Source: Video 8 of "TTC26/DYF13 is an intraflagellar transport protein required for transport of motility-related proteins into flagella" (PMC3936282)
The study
The authors ask what TTC26/DYF13 does in cilia and flagella, using cultured mouse kidney collecting duct cells (IMCD3), zebrafish embryos and the green alga Chlamydomonas. Intraflagellar transport (IFT) is the motor-driven transport of protein complexes within cilia.

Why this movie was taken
IFT88 is a known IFT protein, filmed as a reference for comparison with GFP-tagged TTC26. Living IMCD3 cells stably express mouse IFT88 fused to GFP; no other treatment is given for this movie. Cells were serum-starved for a day to promote cilia and imaged by TIRF microscopy with a 100x objective. Single greyscale panel: bright signal is IFT88-GFP. Printed labels give the protein name and, at the start, the "Tip" and "Base" of the central cilium; the authors oriented cilia using the nucleus. Images were collected at 10 per second for 1 min, played at 2x speed. The file seems to repeat frames, so the exact interval per distinct frame is uncertain. No clock or scale bar is visible in the supplied frames.

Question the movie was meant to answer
How does the IFT88-GFP signal in the cilium behave over time?

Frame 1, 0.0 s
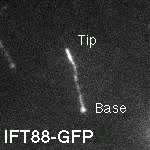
The system is a kidney collecting duct cell's primary cilium, a microtubule-based projection that grows from a basal body. The cilium makes no protein of its own, so supplies must come from the cell body. From other work, kinesin-2 carries IFT trains toward the tip, where they are remodelled, and dynein-2 brings them back. IFT88 belongs to the IFT-B complex that helps build these trains, so IFT88-GFP reports where train material is. This movie asks how that material moves in a living cilium, as a benchmark for TTC26.

At this moment the cilium is fully extended and stocked with IFT88 along its whole length. IFT88 is concentrated in a compact spot at the base, probably the pool from which trains are loaded, and in an elongated stretch covering about the last quarter of the cilium, probably material accumulating before its return. Some of that distal brightness could instead reflect closer contact with the glass, since TIRF excites only a thin layer. Between them the shaft carries fainter, uneven signal with a small focus near mid-length, as expected for discrete trains, though one frame cannot show motion or direction. A neighbouring cell's cilium, dimmer and partly out of view, also has a spot at one end.

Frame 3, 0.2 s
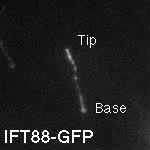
The cilium keeps its IFT88 distribution over this fraction of a second, with stores at base and distal end and scattered material between. The overall dimming is not loss of IFT88: the background and the neighbouring cilium dim too, which points to illumination or display.

The shaft material now resolves into clumps, supporting the idea that IFT88 is packaged in discrete trains. The mid-length focus persists in nearly the same place, and a second stands out just distal to it, near the bend, where the signal was more continuous before. It may be a train whose material has become more distinct from its surroundings, but lower background noise could also have revealed it. A fainter stretch separates these foci from IFT88 near the base.

No directional run is established. In mammalian cilia, trains typically move at roughly half a micrometre per second, so little displacement is expected this soon; the mid-length train could be slow, paused or simply sampled too briefly.

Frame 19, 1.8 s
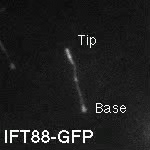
The cilium is already moving IFT88 in both directions while its stores at base and tip persist. The focus near the bend does not simply fade: after holding still for most of a second it advances into the lower edge of the distal stretch, about a tenth of the cilium's length in the following second, as expected of a train carried by kinesin-2. Behind it, fainter material sets out from just above the base near the end of the interval. The brighter stretch above the base meanwhile appears to slide into the basal spot, which brightens slightly; this fits dynein-2-driven return.

The mid-length focus is not one steadily visible train: it blurs into its surroundings, reappears, blurs again and is distinct now, always at nearly the same place. A train moving at typical mammalian speed should have left that spot, so the recurrence probably marks successive trains overlapping or slowing there, or a segment lying closer to the glass. That weakens the earlier suggestion of a single slow or paused train.

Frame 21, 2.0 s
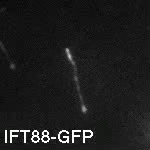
The cilium holds its IFT88 stores at both ends, with only slight rearrangement between them, so continuing transport is not changing the overall balance over this fraction of a second. The mid-length focus loses its sharp peak and spreads into a fainter, longer clump centred very slightly nearer the tip. A train starting outward, or two trains passing, could produce this, but the shift is too close to the image's resolution to count as a run.

Just above the base, the IFT88 signal thins while the basal spot looks more compact. This continues the baseward slide seen at 1.8 s, so returning material probably merged into the basal pool, though some could have moved on up the shaft. The distal stretch keeps its length and looks slightly beaded, as if several trains or clusters are crowded there rather than one uniform deposit. Its persistence cannot tell slow turnover from arrivals that balance departures, and closer contact with the glass remains possible.

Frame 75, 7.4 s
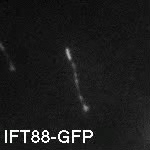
The cilium runs IFT trains both ways along its shaft while its reserves at base and tip persist. One outward run passes mid-shaft at about 3 s and enters the distal reserve by 5 s, covering roughly a sixth of the cilium's length per second, as kinesin-2 would carry it. This is why the distal reserve first runs continuously down to the bend and then shortens and becomes sharply bounded: the proximal material moves into the tip.

A fainter inward run leaves the distal stretch at about 3 s and travels down the shaft at a similar pace, fitting dynein-2. At about 6.4 s it meets a strong new outward clump on the lower shaft, and the overlap makes one bright spot that then splits. By the end, the outward material lies near mid-shaft, and the clump just above the base, across a dim gap, is on the inward path; it is probably the returning material rather than a newly launched train, although identities could be exchanged where the two overlap.

The mid-shaft foci are therefore trains in passage, which weakens my suggestion of a fixed bright segment there. The neighbouring cilium also gains a distinct clump on its shaft, so the patchiness is not peculiar to one cilium.

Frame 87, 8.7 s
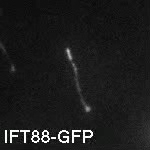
The cilium carries its strongest outward load so far: the IFT88 that left the basal region at about 5.6 s moves continuously from mid-shaft to the bend as one or two closely spaced clumps, and by the end it lies just short of the distal reserve. The run covers about 0.15 of the cilium's length each second, steady enough to fit kinesin-2-carried trains, though without a scale bar this cannot be turned into micrometres.

The clump just above the base moves the other way. It slides toward the basal spot as it fades, and the basal pool brightens at the end, so returning IFT88 has probably joined it by dynein-2-driven transport; blurring means some of it could have spread along the lower shaft instead.

The distal reserve keeps its length and sharp boundary, so this load has not yet been delivered. The cilium's lower part curves slightly as the base shifts sideways, but bending alone would not move clumps along the shaft.

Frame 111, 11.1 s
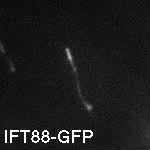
The cilium delivers the large outward load into its distal reserve. Material at the bend draws closer to the reserve over about a second, and the reserve's near edge then brightens into a compact spot, as expected if outward trains arrive and join the crowd there. Because the approach is continuous with the run that began near the base, a purely local rearrangement within the reserve is unlikely.

A second, weaker focus follows from mid-shaft, advancing to the bend by about 10.6 s. This again fits kinesin-2-driven outward transport. By the end it has spread into a faint trail joined to the reserve, whose sharp boundary has softened; this could be material entering or starting back.

Below it, a longer clump barely advances and fades, so not all shaft material moves together; it may be slower, or trains crossing in opposite directions. The base still holds its pool, though more diffusely, and no strong return run stands out.

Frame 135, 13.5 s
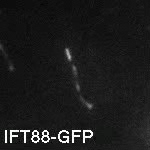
The cilium launches two outward trains, and these sort its shaft IFT88 back into discrete clumps. Material leaves the basal pool at about 12 s as the pool's tail reaches up the shaft, rounds the lower bend and ends as the sharp clump about midway between base and bend. A second, longer clump runs ahead of it along the upper shaft, and by the end it is cut off from the distal reserve by a dark gap. Both advance at about a fifth of the cilium's length per second, as expected of kinesin-2, and the even lower shaft becomes beaded as they separate.

The reserve's near edge first brightens further, consistent with the delivery just before, then fades until the reserve is nearly even and sharply bounded. The arriving material probably spread into the tip pool. Fainter material also spreads baseward from below the reserve and crosses the leading clump, so some IFT88 may have left the tip; this crossing makes the leading clump look longer than one train.

The basal pool dims as the trains depart, which fits loading from it, although the base is also moving and could be leaving the thin excited layer.

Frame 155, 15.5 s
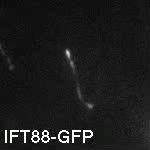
The cilium completes its clearest outward run so far: the compact IFT88 clump from the lower shaft advances steadily and ends just below the distal reserve. It covers about 40% of the cilium in two seconds, a fifth of its length per second, with little bending of the upper shaft, so flicker cannot explain it and a kinesin-2-carried train fits well.

The leading clump reaches the reserve about a second earlier, and IFT88 then brightens at the extreme tip. The distal reserve condenses into a shorter, brighter spot there, so its near-edge material probably moved tipward along with the delivery. The following train has not yet merged with it.

As the outward clump leaves the lower shaft, longer and fainter material separates from it and spreads toward the bend nearest the base. This suggests dynein-2-driven return, probably of trains that overlapped the outward one, although its slow spread makes it less certain than the outward run. The basal pool also tightens as its tail thins.

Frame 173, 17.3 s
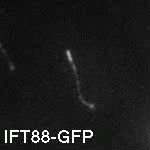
The cilium now shows transport in both directions: outward material probably joins the distal reserve while IFT88 on the lower shaft moves toward the base. The compact train that had stopped short of the tip first loses the gap separating it from the reserve. The reserve then lengthens back down the shaft and becomes evenly filled, as expected if the train docks and its IFT88 adds to the tip pool. A fainter clump remains just below, either material left behind or a train setting off; its direction is unclear.

The long lower-shaft clump slides down to the bend nearest the base, and the previously dim stretch between bend and basal pool fills. This ordered shift strengthens the case for the dynein-2-driven return suggested at 15.5 s. Trains newly leaving the base could add to that stretch, however, and merging with the basal pool is not seen. The base also moves slightly sideways, but this alone would hardly fill the gap.

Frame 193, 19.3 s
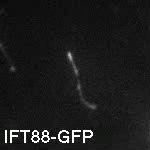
The cilium starts its strongest return run: a large IFT88 clump leaves the distal reserve at about 17.7 s and moves baseward down the upper shaft, as expected of trains driven by dynein-2 after turnaround at the tip. The tip loses a tenth of its IFT88 while the shaft gains about a quarter, so material is moving out of the reserve rather than merely queuing below it. The reserve shortens to a compact spot at the tip, and the departing material forms the fainter stretch below it, ending in a distinct clump. A smaller clump travels ahead of the main one; the lower end of the stretch seems to lengthen, draw back and lengthen again because first the leader and then the brighter follower stands out. The docking at 17.3 s was therefore followed within a second or so by departure, though whether the same molecules left cannot be told.

A separate clump sharpens on the mid-shaft at the end. It lies where the smaller inward clump would meet outward material, so its direction is unclear. Near the base, the pool broadens toward the shaft and loses its sharp peak without a single clump seen entering. The whole cilium drifts slightly, which does not explain the new clumps.

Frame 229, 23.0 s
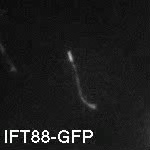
The cilium carries the large inward load almost to its base. The clump that left the tip at about 18 s moves continuously down the shaft, merges with the mid-shaft clump into one elongated mass, and reaches and stretches around the bend nearest the base, leaving a dim gap behind. It covers close to half the cilium in under four seconds, about 0.13 of the cilium's length per second, slightly slower than the outward runs. This unbroken path, with little bending of the shaft, is strong evidence for dynein-2-driven return. Trains could still have joined or left the load on the way, and final entry into the basal pool is not resolved, although that stretch and the pool are brighter at the end.

Meanwhile two trains pass on the upper shaft. An outward one approaches the tip and explains why the reserve ends compact, sharply bounded and brightest at its near edge. A smaller inward clump sets off from below the reserve and loosens as it moves down. The beaded clump that appears briefly there is probably the two overlapping. The tip pool thus persists while shaft material turns over.

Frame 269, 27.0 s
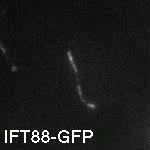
The cilium shifts IFT88 out of its tip reserve and takes the returning load in at its base. The inward mass seen at 23.0 s slows as it rounds the bend and reaches the basal pool by about 25.5 s; the pool brightens and becomes compact as the bend beside it dims. In Chlamydomonas, returning IFT-B proteins re-enter the basal pool and some are reused in new outward trains (PMC5451262), so this pool may be restocked the same way.

At the other end, the tip loses about a fifth of its IFT88, most strongly at its extreme end. A small clump appears just below the reserve, stands apart briefly, then becomes part of a continuous stretch about twice the reserve's starting length, whose lower edge creeps baseward. Total IFT88 in the cilium hardly changes, so bleaching does not explain the loss; dynein-2-driven departure does, though no train breaks free to complete a run yet.

On the lower shaft, a clump emerges, shifts slightly toward the bend nearest the base and blurs. Another stands at nearly the same place by the end, and its first small steps are outward, so it is probably a new train.

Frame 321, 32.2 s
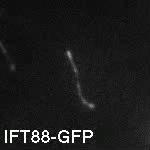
The cilium now sends several trains through its shaft at once, in both directions. An inward train leaves the lengthened distal stretch and an outward one rises from the lower shaft; they meet near mid-shaft at about 28.2 s, which fills the gap within a second and leaves an almost even shaft. The inward one continues to the lower bend by about 30 s, fitting dynein-2. The outward one reaches the tip region at about 30.8 s, a second follows about a second later, and a third is on its way, so kinesin-2 trains are arriving roughly once a second or two. These outward runs cover about 0.12 to 0.18 of the cilium's length per second.

The tip first continues to lose IFT88, then partly recovers at its extreme end as these trains arrive. The separate clump at the bend below the compact reserve at the end is the third outward train in transit. On the lower shaft, IFT88 gathers toward the bend nearest the base and finally joins the basal pool in a bright tail, which could be returning or newly loaded trains.

A dim gap reappears just below the distal bend, so that segment may lie slightly farther from the glass; its filling as trains pass shows this is not the whole explanation.

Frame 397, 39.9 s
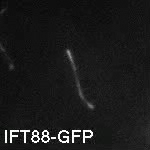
The cilium keeps exchanging IFT88 between base and tip, and single trains can be followed again. An outward one leaves the lower bend just after 32.4 s and reaches the tip region by about 36 s, a fifth of the cilium's length per second; as it passes, IFT88 briefly gathers at the distal bend again, and the tip reserve then becomes compact and sharply bounded as the upper shaft dims. This is kinesin-2 delivery rather than baseward loss. A fainter clump moves down the lower shaft toward the base over the same seconds, fitting dynein-2.

Further outward material follows, and the reserve lengthens into a tapering stretch that ends continuous with an almost even shaft, as expected if new arrivals queue below the tip or return trains begin to leave. The tip holds somewhat more IFT88 than at 32.2 s, which favours net arrival. The stretch below the distal bend fills as trains pass but stays the dimmest part of the shaft on average, so it may still lie slightly farther from the glass.

The cilium also straightens: its bend near the base opens gradually. Primary cilia generally lack active beating, so this is probably passive flexing or pivoting at the base, and it could alter brightness there.

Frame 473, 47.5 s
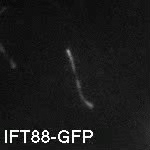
The cilium carries a succession of trains through the shaft while both reserves persist, so the repeated gathering and dispersal of clumps is trains passing and meeting. An outward one climbs from the lower shaft at about 39.5 s and reaches the tip region by 42.5 s. At nearly that moment an inward one leaves the lower edge of the reserve and travels to mid-shaft by 44.8 s, about 0.18 of the cilium's length per second in each direction. Turnaround at the tip could therefore be quick, although the same molecules cannot be shown to have arrived and left.

The sharp clump near mid-shaft at 44.5 s, with dim stretches on either side, is this returning load. It stays there for about a second while outward material meets it, then part of the signal continues outward to the tip region by 47.5 s and part drifts baseward. Meeting trains explain the brightening, though a pause or slightly closer contact with the glass could prolong it. By the end a longer clump sits just below, separated from the distal stretch by a gap.

A small clump also appears at the bend nearest the base, and the basal pool lengthens into a tail, from returning or newly loaded trains. The straightening does not continue: the basal bend remains, and the neighbouring cilium's end shifts independently, as passive flexing would allow.

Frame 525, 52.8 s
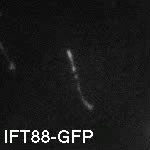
The cilium sends another large load outward while both reserves hold. A broad clump moves from the lower shaft at about 48 s to the reserve's near edge by 51.5 s, at roughly 0.19 of the cilium's length per second. As it passes, the upper shaft first softens into one long distal stretch, which then condenses into a short, brighter tip reserve. The tip ends with a little more IFT88 than it started with, so this is delivery by kinesin-2 rather than loss toward the base.

Inward material leaves the reserve soon after the delivery. By the end, a sharp clump stands on the upper shaft at nearly the place of the earlier one, with a smaller one just below it: the upper lies on an inward path from the reserve and the lower on a short outward path, so they appear to be about to meet. This site below the tip has been brighter than its surroundings on average, so trains may also slow there, or it may lie closer to the glass. The finer graininess of this last view could exaggerate the gaps.

The basal pool dims, then fills again toward the bend, either from returning trains or from newly loading ones.

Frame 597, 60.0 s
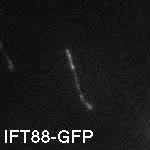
The cilium shows one of its cleanest outward runs: from about 53 s a clump rises from the lower shaft and moves without interruption to the tip reserve by 57 s, about 0.18 of the cilium's length per second, as a kinesin-2-carried train would. On the way it meets inward material coming from the upper-shaft clumps, which makes the shaft look briefly even before the outward load gathers into the long distal stretch and the shaft below it thins.

Soon after this arrival, an inward clump leaves the lower edge of the stretch and reaches mid-shaft by about 59 s, fitting dynein-2. By the end the extreme tip has lost IFT88 and the upper shaft has gained it. The stretch's lower edge sharpens into a spot brighter than the tip itself, at nearly the site of the earlier clump. Since trains pass this site in both directions, the spot probably marks trains slowing or overlapping there rather than one parked train, although closer contact with the glass could still favour it.

Near the base, faint inward material reaches the bend at about 58 s; a clump is then visible there and ends slightly farther up the shaft. It may be a train starting outward, but the shift is small.

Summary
The primary cilium depends on the cell body for protein. From other work, kinesin-2 carries IFT trains outward and dynein-2 returns them; IFT88-GFP marks this train material. Here IFT88 stayed concentrated at base and tip for the whole minute, while clumps crossed the shaft between them in both directions. At least eleven outward runs covered two-thirds of the cilium or more, about one every five to six seconds, the clearest at 5.6–10, 12–16, 39–42.5, 48–51.5 and 53–57 s. The strongest inward run left the tip at about 18 s, reached the lower bend at about 23 s and joined the basal pool by about 25.5 s; others are clear at 26–30 and 42.5–46 s. Where trains met, they made brief bright spots and then separated, so clumps that seemed to form and disperse in place were mostly trains passing. Between about 16 and 29 s the tip lost some 40% of its IFT88 while the total in the cilium hardly changed, so material moved from tip to shaft and base. Meanwhile the base moved sideways and the lower cilium bent, mostly by 17.3 s, before the strongest inward run.

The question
IFT88-GFP behaves as persistent stores at base and tip, joined by trains that run both ways along the shaft. The movie answers this well. Persistence is clear from 0.0, 17.3, 32.2 and 60.0 s. Outward runs are steady, at about 0.12–0.21 of the cilium's length per second, so a full crossing takes roughly five to eight seconds. Inward runs range from about 0.13 to 0.18 of its length per second, and one was followed from the tip to the basal pool, though trains may have joined or left it on the way. Consecutive frames are distinct and match ten images per second, so these times are usable; without a scale bar they cannot be turned into micrometres. Published speeds in these cells are about 0.4–0.45 µm/s in both directions for several other IFT components (PMC4171540). Weaker trains are probably missed, so the frequency is a minimum. In the companion movie, TTC26-GFP clumps also cross the cilium in both directions, as expected if TTC26 travels with IFT.

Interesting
1. The tip reserve gives up IFT88 in bursts: compact at 7.4 and 32.2 s, about twice as long at 27.0 and 60.0 s, with a loss of some 40% between 16 and 29 s that reappears along the shaft and at the base. Departures may be released in groups while arrivals are more regular. I am confident of the loss, which bleaching does not explain, but not of its trigger. Photoactivating the tip reserve and tracking departure would show whether trains that arrive together also leave together.

2. A site below the tip reserve, near the distal bend, stays brighter than its surroundings on average throughout and most strongly in the last 20 s, while trains pass it in both directions. Trains may slow there, perhaps where microtubule doublets end. Confidence is low, because closer contact with the glass could brighten that site. A uniform membrane marker and a tubulin-modification marker would test this.

3. The base moves sideways by roughly a seventh of the cilium's length between 0.0 and 17.3 s while the tip stays nearly still, so the lower cilium bends; it partly straightens after 32 s. The distal part may adhere to the glass while the cell shifts its basal body. The movement is clear; adhesion is a guess. Imaging a basal-body marker and the cell body, on non-adhesive surfaces or with actomyosin inhibited, would test it.

